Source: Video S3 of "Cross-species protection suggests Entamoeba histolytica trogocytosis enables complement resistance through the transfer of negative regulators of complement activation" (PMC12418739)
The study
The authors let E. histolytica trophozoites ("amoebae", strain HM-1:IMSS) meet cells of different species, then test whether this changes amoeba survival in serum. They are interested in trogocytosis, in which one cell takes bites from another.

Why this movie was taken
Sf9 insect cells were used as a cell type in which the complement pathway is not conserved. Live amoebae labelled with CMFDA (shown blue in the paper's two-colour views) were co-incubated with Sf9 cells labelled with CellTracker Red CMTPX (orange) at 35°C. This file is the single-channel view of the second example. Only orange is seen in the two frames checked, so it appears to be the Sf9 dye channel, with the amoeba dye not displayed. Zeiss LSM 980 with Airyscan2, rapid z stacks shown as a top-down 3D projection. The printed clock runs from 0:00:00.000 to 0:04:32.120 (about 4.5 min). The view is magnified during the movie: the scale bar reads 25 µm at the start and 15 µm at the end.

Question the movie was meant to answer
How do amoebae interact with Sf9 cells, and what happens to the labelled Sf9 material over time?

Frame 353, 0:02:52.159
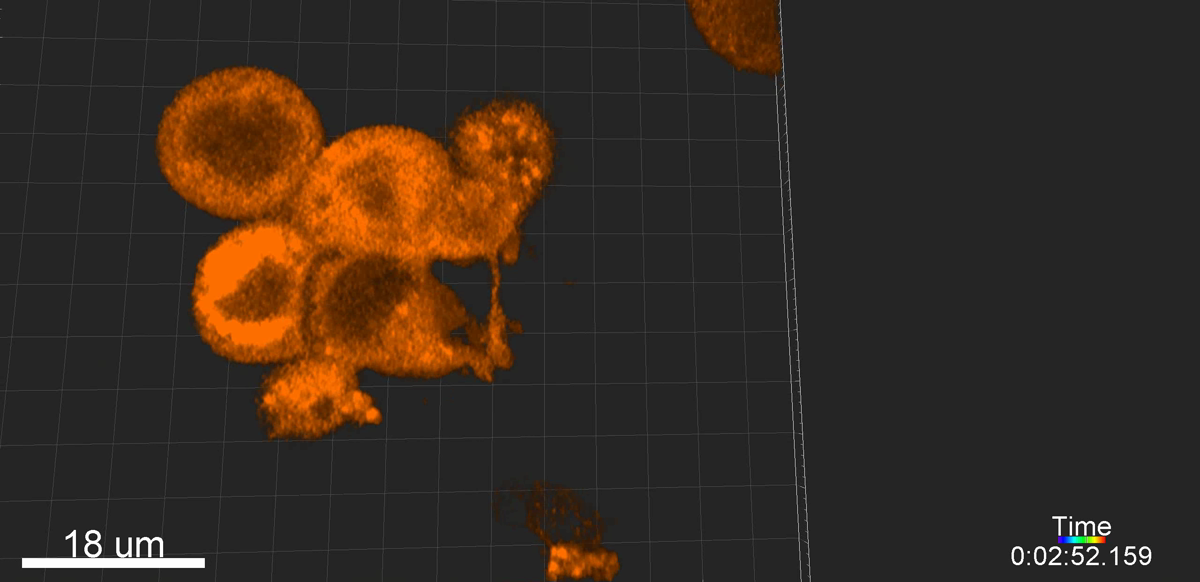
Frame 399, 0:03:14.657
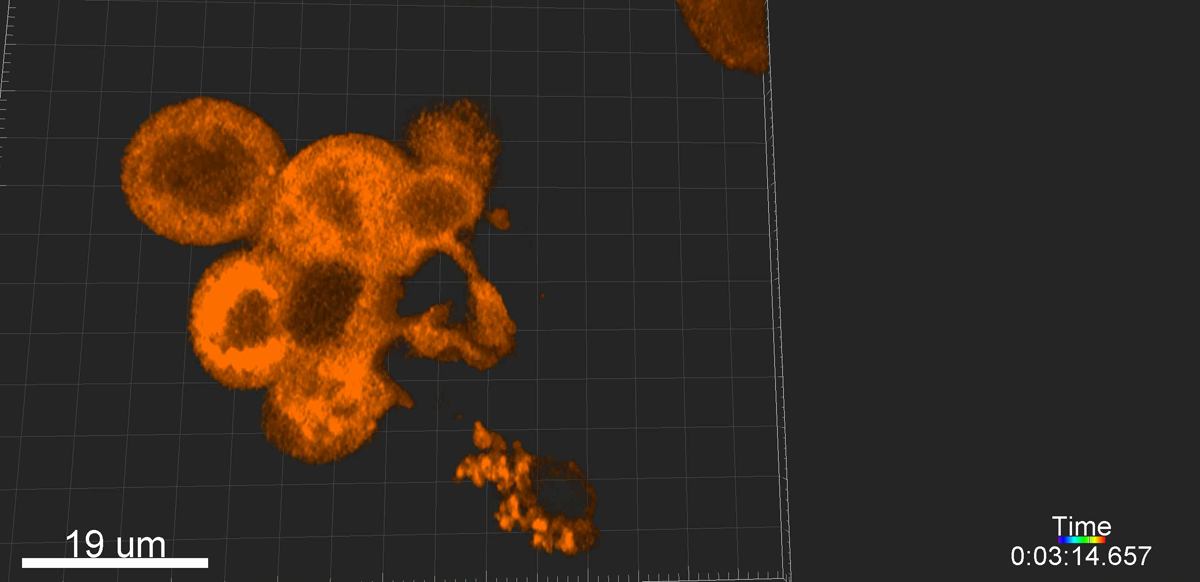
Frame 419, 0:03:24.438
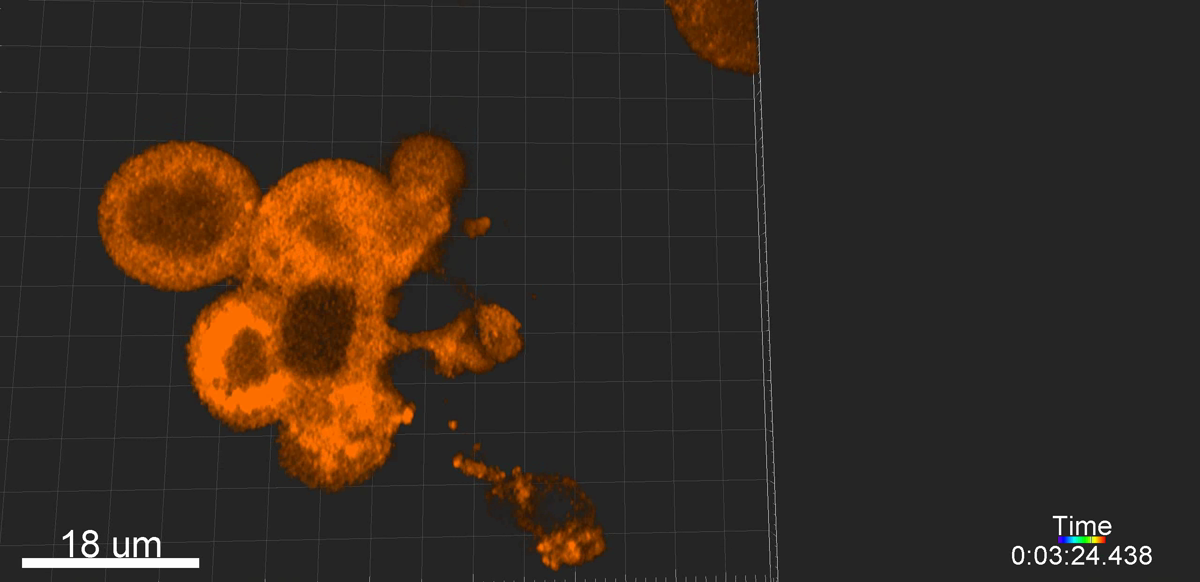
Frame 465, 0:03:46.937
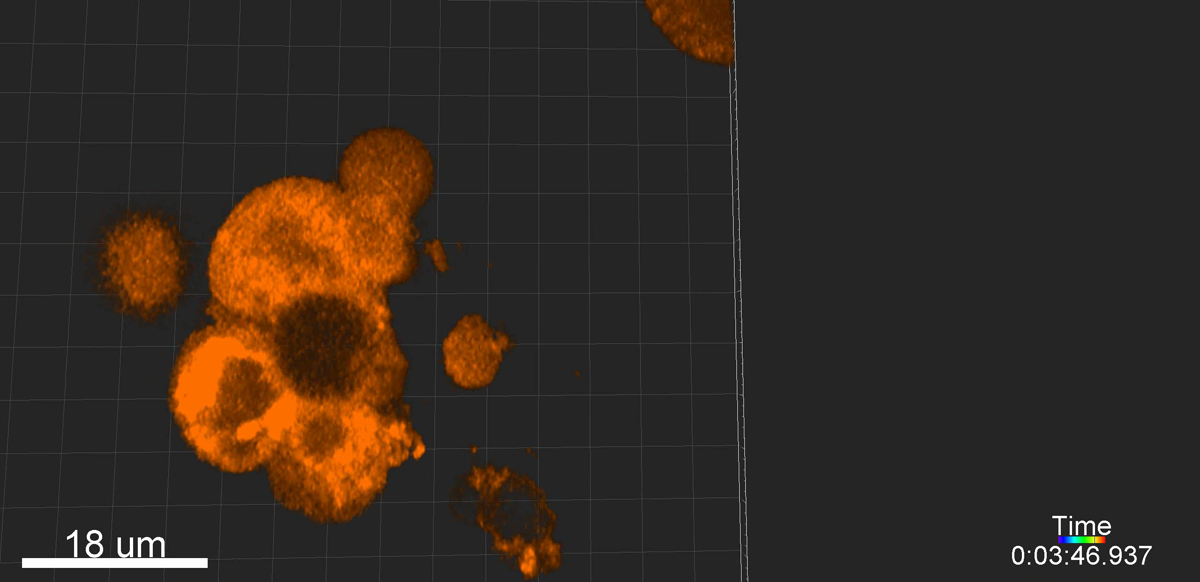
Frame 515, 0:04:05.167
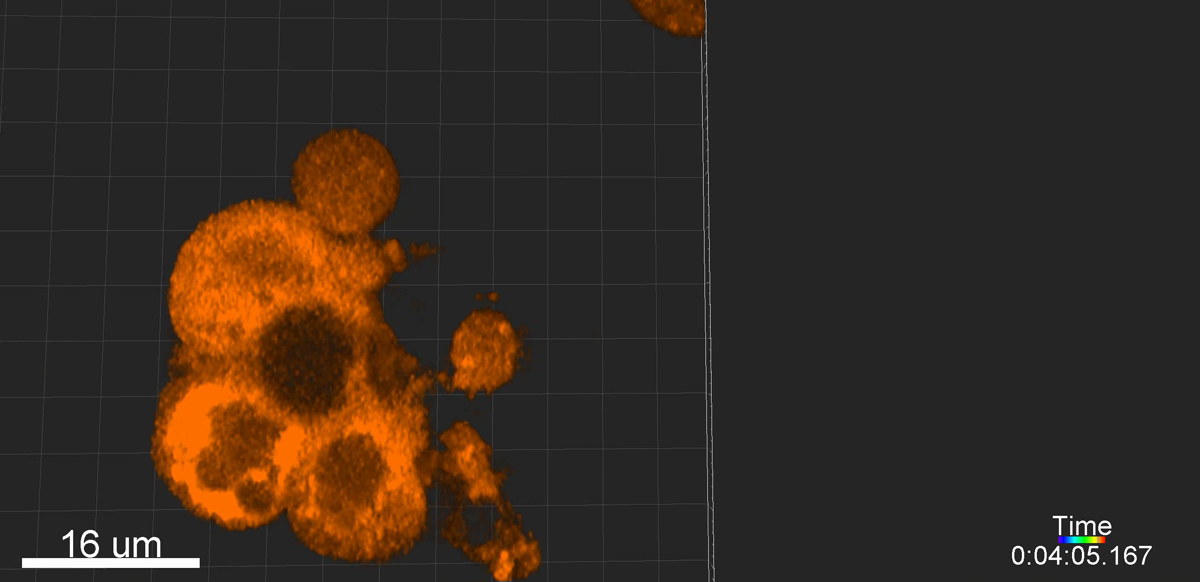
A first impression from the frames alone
The best candidate bite may contain cytoplasm from two donor cells. Frames: from about 3:03 to 3:40 the club appears continuous both with the second donor's strand and with the first donor's arm; after both links are lost, one rounded body remains. The notes place it inside the amoeba's outline. Inference: the amoeba may have gathered adjoining processes into one pocket, or the two Sf9 membranes may have fused under compression. A trogocytic bite is normally considered to come from one donor, so a shared bite would be unusual. Projection overlap of two separate knobs is the main alternative.

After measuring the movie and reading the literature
Two bites side by side, probably not one
In one filmed event, a blob inside an amoeba that looked like a single bite from two insect cells shows up for about 20 seconds as two knobs with amoeba signal between them, although a late merger is not ruled out.

An amoeba eating by trogocytosis draws its prey into a narrow strand whose swollen end pinches off as a bite. The first reader saw one swollen club attached to two Sf9 cells and asked whether one bite could hold cytoplasm from both. The tests that would decide this, following each link through raw z slices or dyeing donors differently, cannot be run on a rendered one-dye movie. What follows concerns one event.

The meeting is real: two strands, traced in projection to two Sf9 cells, converge inside the amoeba. The paper's legend already says this amoeba is performing trogocytosis on at least two Sf9 cells simultaneously. Fig. 5a shows a different event, and Fig. S4 only lysis data.

The continuous club is not supported from 405 to 449. In 12 of 12 sampled frames the orange-only view has a seam below the range found inside Sf9 material, narrowly at some later frames. In the same 12, adding the amoeba channel hides 25-85 grey levels of red in the seam, against a control 99th percentile of 9-11 and 3 or less over the knobs. I infer that amoeba material separates the knobs, but Blend rendering could place it above them.

Other measurements limit this reading. At 357-402 the seam is unclear and occlusion is small (6 of 8 frames above control). At 452-465 occlusion is absent in 5 of 5 frames, and the seam has almost gone at 455. A blue rise in the seam, which I first cited, does not exceed control. Nor is the first knob's area reliably constant: excluding its arm, it gains 2-8 µm2 as the second knob disappears.

I still favour two neighbouring bites. The second knob loses about 25-31 µm2 of projected area, far more than the first gains, and the first can also grow from its own arm. Absence of a seam is weak evidence of fusion: 5 of 8 contacts between separate Sf9 bodies show none by the same measure. Tips of apparently the same cells touched and parted earlier. A far-left cell vanishes over roughly the same interval, so the second knob may have left the imaged depth; retraction or passing behind the first is equally possible.

Video S1 has no comparable site. Opened papers describe tunnels, trogosomes and multi-cell attachment, with no two-donor bite in the passages read. Verdict: probably two neighbouring bites that looked like one through crowding and projection; a late merger keeps about 12%.

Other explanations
1) Late merging at 452-465, by Sf9 fusion or into one amoeba compartment (about 12%). For: seam and occlusion vanish, and the arm-excluded first knob gains 2.1-8.1 µm2. Against: the second knob loses 25-31 µm2 of area over the same span, far more than that gain; the gain can also come from the first donor's arm flowing in and from rounding. Area is not volume.
2) Two donor knobs in one common pocket from the start, 357-449 (about 4%). Against: occlusion in 12 of 12 frames from 405. Not excluded at 357-402.
3) Both strands from one looping donor (about 2%). They trace to separate bodies in projection and the legend counts at least two cells; not tested slice by slice.
4) For the loss of the second knob: leaving the imaged depth, sliding back, or passing behind the first knob. Not separable here, and compatible with the main reading.

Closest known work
Nearest: PMC12418739 (opened, passages and legends): the same event, reported as one amoeba biting at least two cells at once. Left as new: nothing demonstrated; a shared bite would be new relative to it but is not shown.
PMC5524646 (opened, passages): tunnels and newly formed trogosomes during ingestion of live CHO cells; same strand-and-bulb process, no two-donor bite in the passages read.
PMC8616307 (opened, passages): review of the trogocytic tunnel and of tubular bridges between mature and new trogosomes, a possible route for later mixing; no two-donor bite in the passages read.
PMC6495370 (opened, passages): amoebae attached to numerous human cells ('rosettes'); several targets at once is ordinary.
PMC8941920, PMC5574710 (not opened; abstract openings only): amoebic trogocytosis.
Searches found no direct report of a shared bite.

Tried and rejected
Withdrawn from the first version: that a blue rise proves amoeba material in the seam (not above control), and that the first knob's area is unchanged (depends on threshold and on including the arm). Replaced by the paired red-loss test. Watershed failed at 455, so it is omitted from areas. A fixed-box left-cell count and tether box were affected by view motion and are not used. Seam endpoints were hand-placed; jitter is reported in a check. Image differences jump only every 3-4 frames, so neighbouring sampled frames are not all independent.

